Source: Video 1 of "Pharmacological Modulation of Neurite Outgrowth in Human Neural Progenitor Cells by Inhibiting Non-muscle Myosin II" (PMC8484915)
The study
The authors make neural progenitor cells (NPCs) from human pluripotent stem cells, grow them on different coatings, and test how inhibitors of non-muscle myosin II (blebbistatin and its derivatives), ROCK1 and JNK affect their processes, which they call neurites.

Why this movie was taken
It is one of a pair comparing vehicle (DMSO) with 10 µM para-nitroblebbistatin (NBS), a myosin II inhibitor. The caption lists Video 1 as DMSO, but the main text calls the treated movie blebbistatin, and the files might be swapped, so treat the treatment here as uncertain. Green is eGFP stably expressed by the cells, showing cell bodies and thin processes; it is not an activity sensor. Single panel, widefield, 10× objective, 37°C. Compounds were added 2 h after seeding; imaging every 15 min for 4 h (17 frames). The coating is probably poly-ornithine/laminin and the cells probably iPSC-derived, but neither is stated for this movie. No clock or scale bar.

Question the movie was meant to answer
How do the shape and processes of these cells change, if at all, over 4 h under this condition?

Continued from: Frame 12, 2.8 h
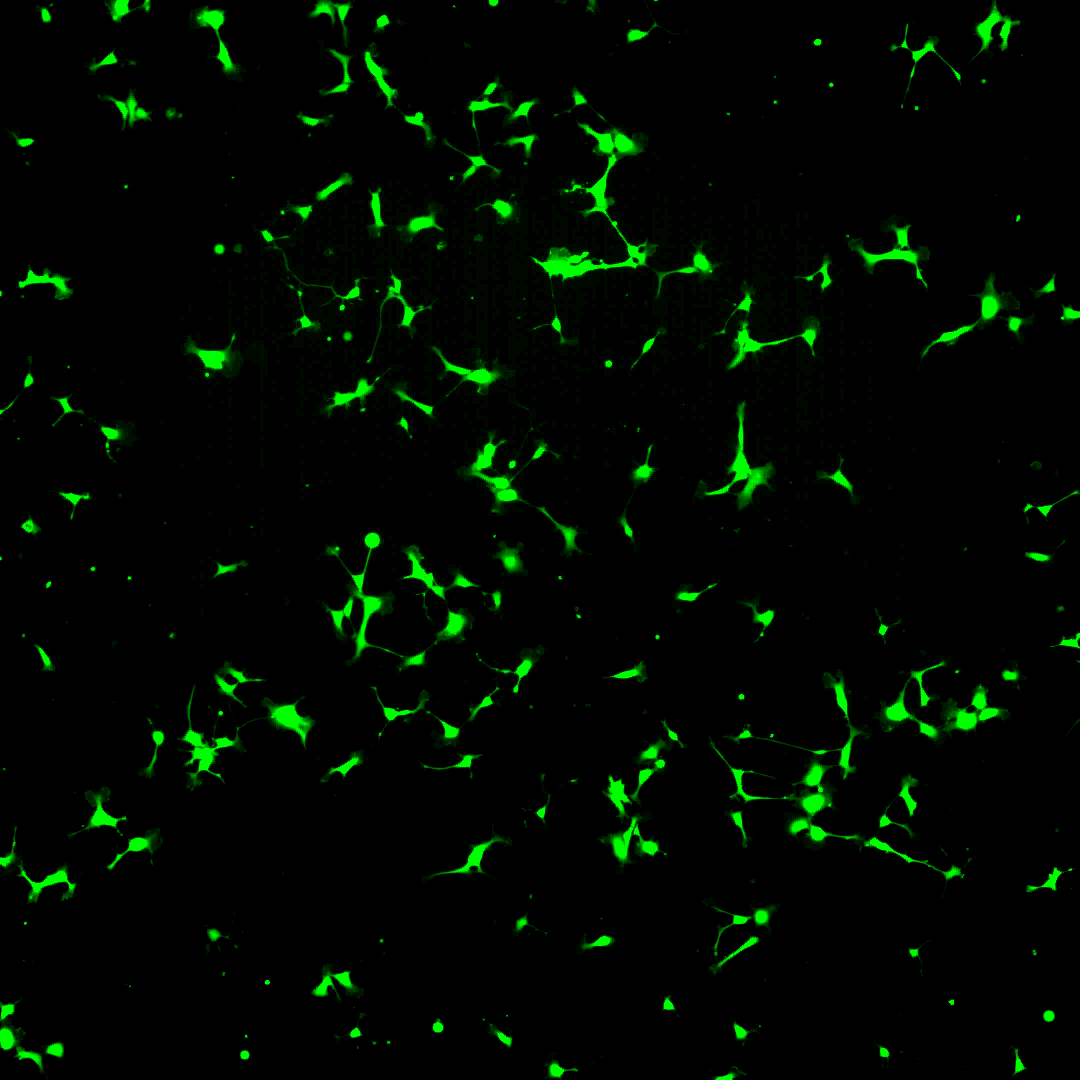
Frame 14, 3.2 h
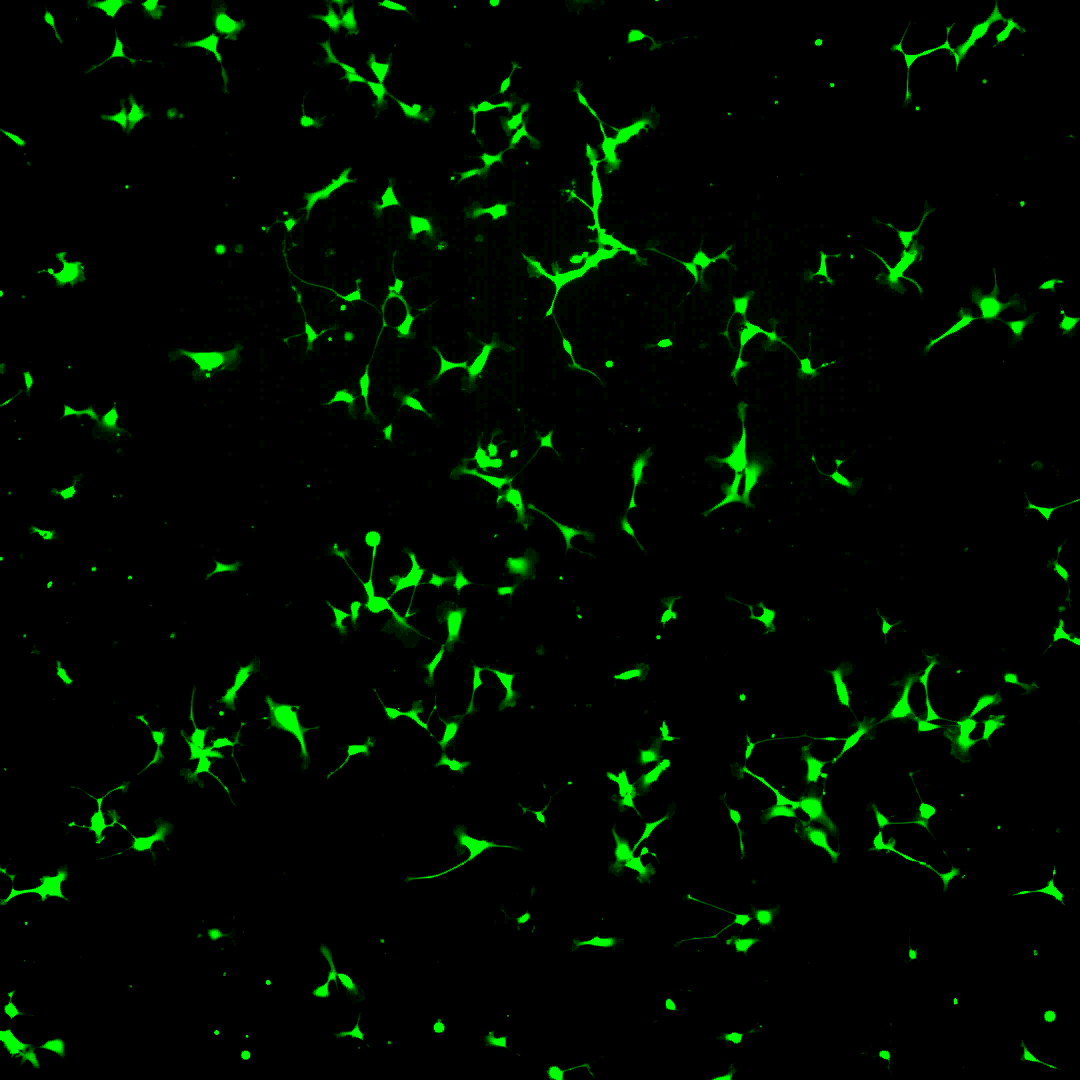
The progenitors are again lengthening thin processes and rewiring contacts, with actin-rich tips probably leading and microtubules consolidating behind. At lower right, a two-armed cell lengthens both arms, and in the lower centre a cell with a long leftward process adds an opposing one. At lower left, a broadly spread cell becomes slender-armed, suggesting the membrane between its anchored tips withdraws.

An existing process can also become a bridge: left of centre, a cell below elongates up to the persistent process and joins its tip, while the cells at its origin close into a loop. In the lower right, the two larger networks join above while the cluster's recent lower link is lost.

The small cell below the upper-central cluster now moves away and regrows its far process, so its earlier approach was reversible rather than steady reeling-in. The former ring loses its lower link as a thin lamella spreads there. The settled sphere nearby still hangs from a straight link without flattening, two hours after landing, so it probably adheres poorly to the coating or is nonviable. Treatment remains unresolved.

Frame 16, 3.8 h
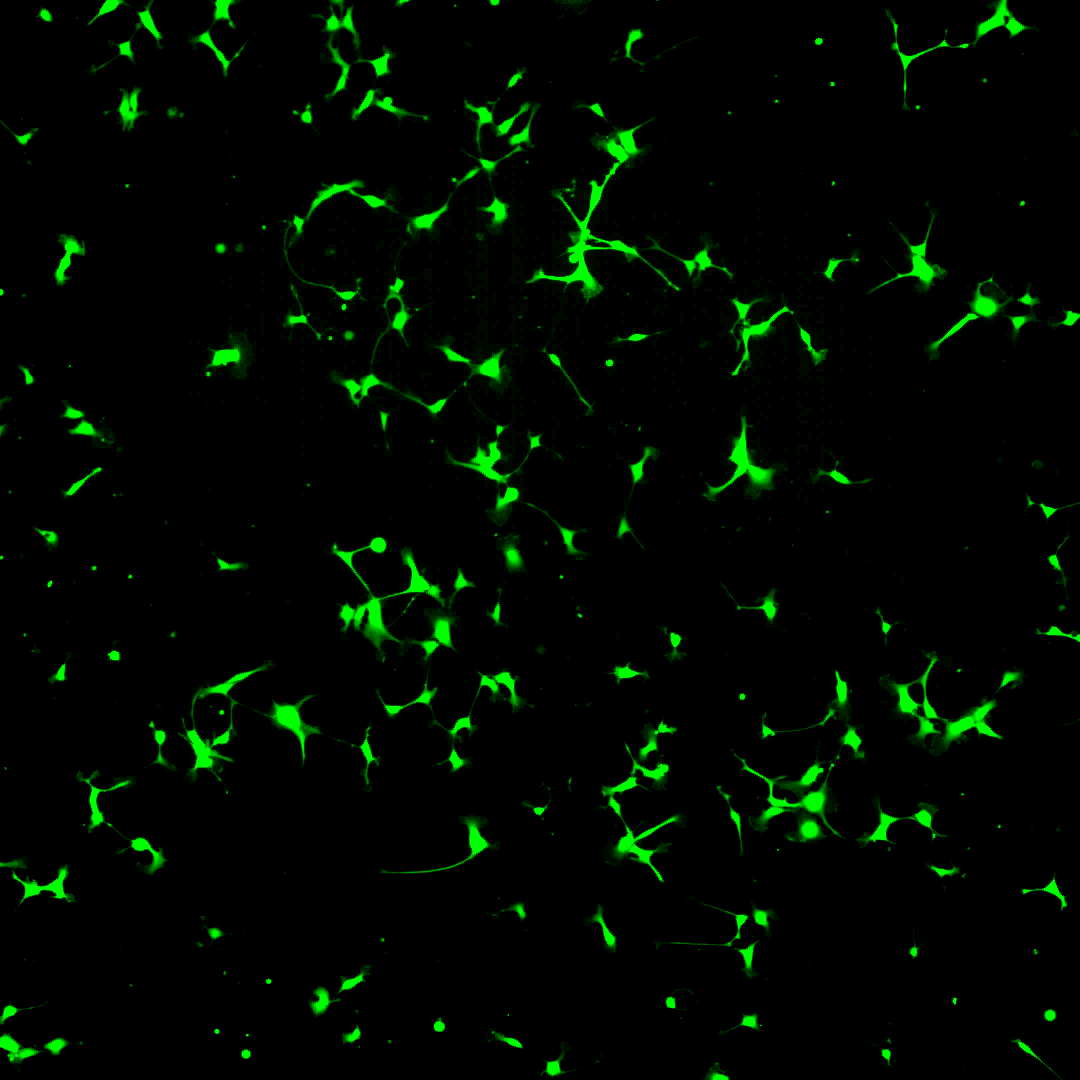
The progenitors are now consolidating some processes while withdrawing others, and nearby cells are gathering into chains. The lower-centre cell keeps lengthening its long leftward process but loses the opposing one, fitting competition in which microtubules probably stabilise one extension. The upper-central cluster steadily lengthens one rightward arm while reorganising its lower arms into a star. Its downward strand fades by 3.5 h while the small cell beyond moves slightly farther off and keeps its long far process, so the contact has thinned or detached rather than reeled the cell in.

Upper-left cells elongate and meet end to end, linking the origin of a persistent process to the ring above. At lower left, a strand again joins the polygonal cell to the group on one side, and a neighbour on the other side extends a thin process toward it without yet clearly closing the gap. Meanwhile, the recent bridge between the lower-right networks breaks by 3.5 h.

The settled sphere's link shortens and its anchor slides up the process that held it, passing through a Y-shaped junction at 3.5 h, as a tensed link zipping along its support would. Shape and contacts remain dynamic, and these events alone cannot identify the treatment.

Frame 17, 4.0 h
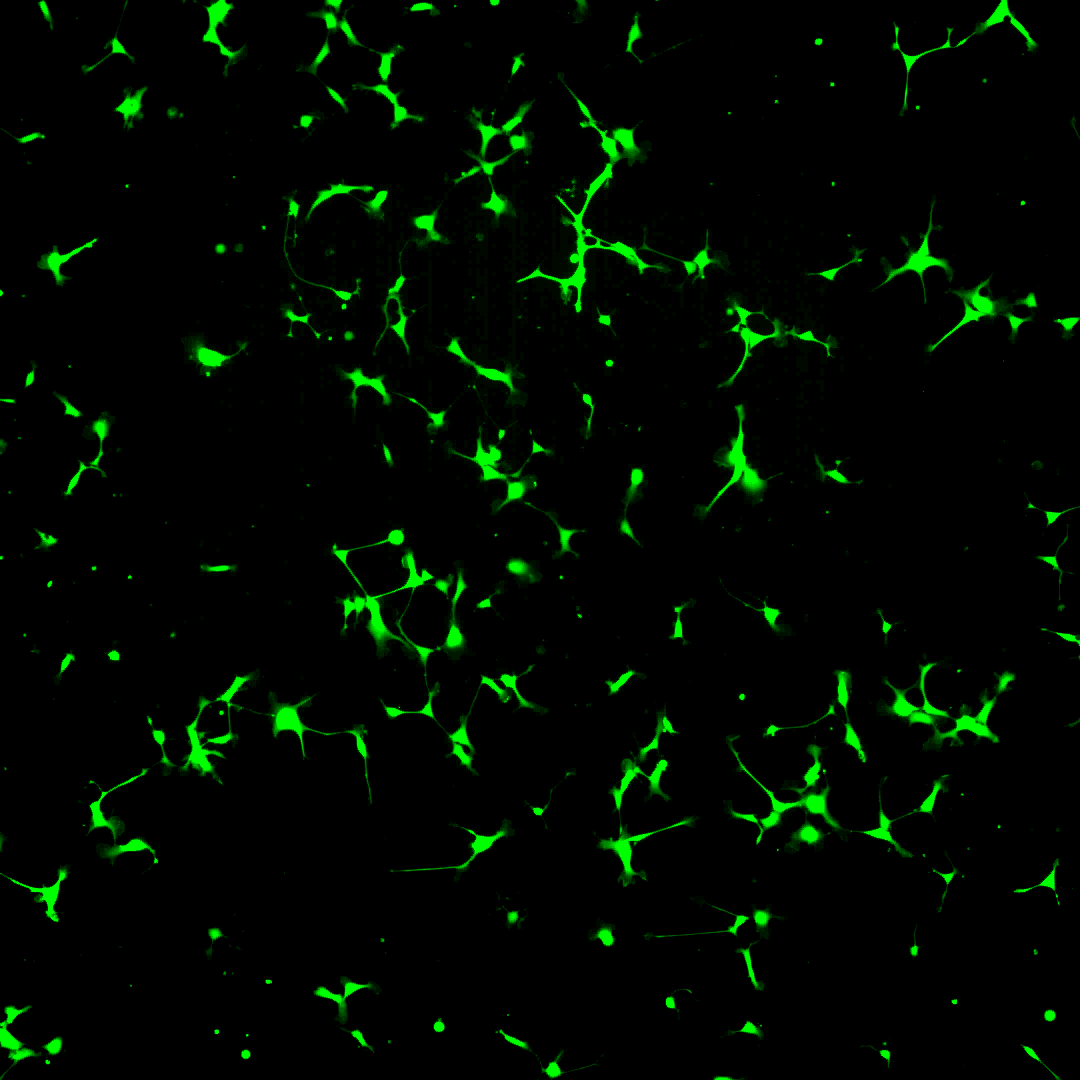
The progenitors end the movie still exchanging contacts. The upper-left chain breaks within 15 minutes and one member compacts, while the nearby bridge below the small loop detaches and shortens; of the two long-lived processes, only the curved one stays extended. The upper-central cluster's rightward arm also shortens.

New growth balances these losses. In the former ring, a right-hand cell extends upward, and a slender strand now reaches the lower cell, closing a loop. At lower left, the polygonal cell's gap to its neighbour closes into a continuous strand. The settled sphere's link lengthens and stays straight, fitting tension. The lower-centre cell keeps its long process while regrowing opposing arms, weakening the single-winner idea.

Over four hours, many compact cells become slender, branched and transiently networked, and process length per cell roughly triples, probably through actin-driven protrusion and microtubule support. Cell bodies keep moving, about a third of a body width per 15 minutes, and most thin processes are replaced or displaced within an hour. In the paired movie, bodies stay nearly in place while curved processes grow and persist. The motile, retracting, straight-armed behaviour here therefore fits intact myosin II, so this is probably the vehicle movie, as captioned.

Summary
Neural progenitors shape themselves by balancing actin-driven protrusion, microtubule support and adhesion against myosin II contractility. At 0.0 h, about two hours after seeding, most were compact or skirted, although a few already carried slender processes. Within fifteen minutes many spread or branched. By 0.8 h tapered bodies and thin arms were common, as membrane between anchored tips probably withdrew. From 1.2 to 2.2 h cells moved, met and formed bridges, yet processes also retracted and partners changed. By 3.2 h longer processes and multicellular chains were widespread, including a curved process left of centre that was still extended at 4.0 h. Other links kept breaking: the upper-left chain and a nearby bridge were lost between 3.8 and 4.0 h while the former ring gained a strand. The population therefore became more elongated, branched and connected, but its individual contacts stayed transient and its cell bodies kept moving. A minority of spheres never spread, and probably were not viable.

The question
Largely yes for the shape change. Over 4 h, many progenitors go from compact to slender and branched, and process length per cell roughly triples. Somewhat more than half of that gain comes by about 0.8 h; 2.2, 3.2 and 4.0 h show slower further growth in an unstable network. Change is not uniform, because processes also retract and cells compact. This movie alone does not reveal the cause, but the paired movie helps. There, cell bodies move less than half as far per 15 minutes, and about 46% of process length is still in place an hour later, against about 22% here. Its processes are more curved, its bodies rounder. In this NPC system myosin II inhibitors elicit extensive neurites faster than normal development (PMC9606406), and in neurons they speed growth of early minor processes (PMC7563147). The motile, retracting cells here therefore fit intact contractility, so this is probably vehicle and the caption order probably right. That rests on one movie each, with more clumps in the paired field, so replicates with confirmed file identity are needed. Process growth over 4 h occurs in both movies and is not by itself a sign of inhibition.

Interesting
1. Shape change is front-loaded while movement is not: many cells branch by 0.2 h and are slender by 0.8 h, but process length keeps rising more slowly and cell bodies travel somewhat faster late on. Compound addition, medium exchange or normal spreading could trigger the early burst. I am fairly sure of the timing, not the cause. Test by imaging before addition, with vehicle and washout controls.

2. A sphere appears on a process left of centre between 1.0 and 1.2 h, probably settling from the medium, and stays round to 4.0 h while the cells holding it move it about. It is thus a passenger caught on the network rather than a ring cell rounding for mitosis. It may be dying or unable to grip the coating. Its late arrival and persistence are clear; its state is not. Test with a viability or caspase dye and by washing off floating cells before imaging.

3. Cells enclose cell-free spaces, as in the small upper-left loop at 3.2 and 4.0 h and the former ring at 4.0 h. Adhesive, tensioned contacts could maintain these loops, or processes may simply meet by chance. Confidence in tension is low, although many links are straight and one swings as its anchoring cell moves. Test by laser-cutting strands and measuring recoil, labelling N-cadherin, and comparing loop frequency with randomised positions.

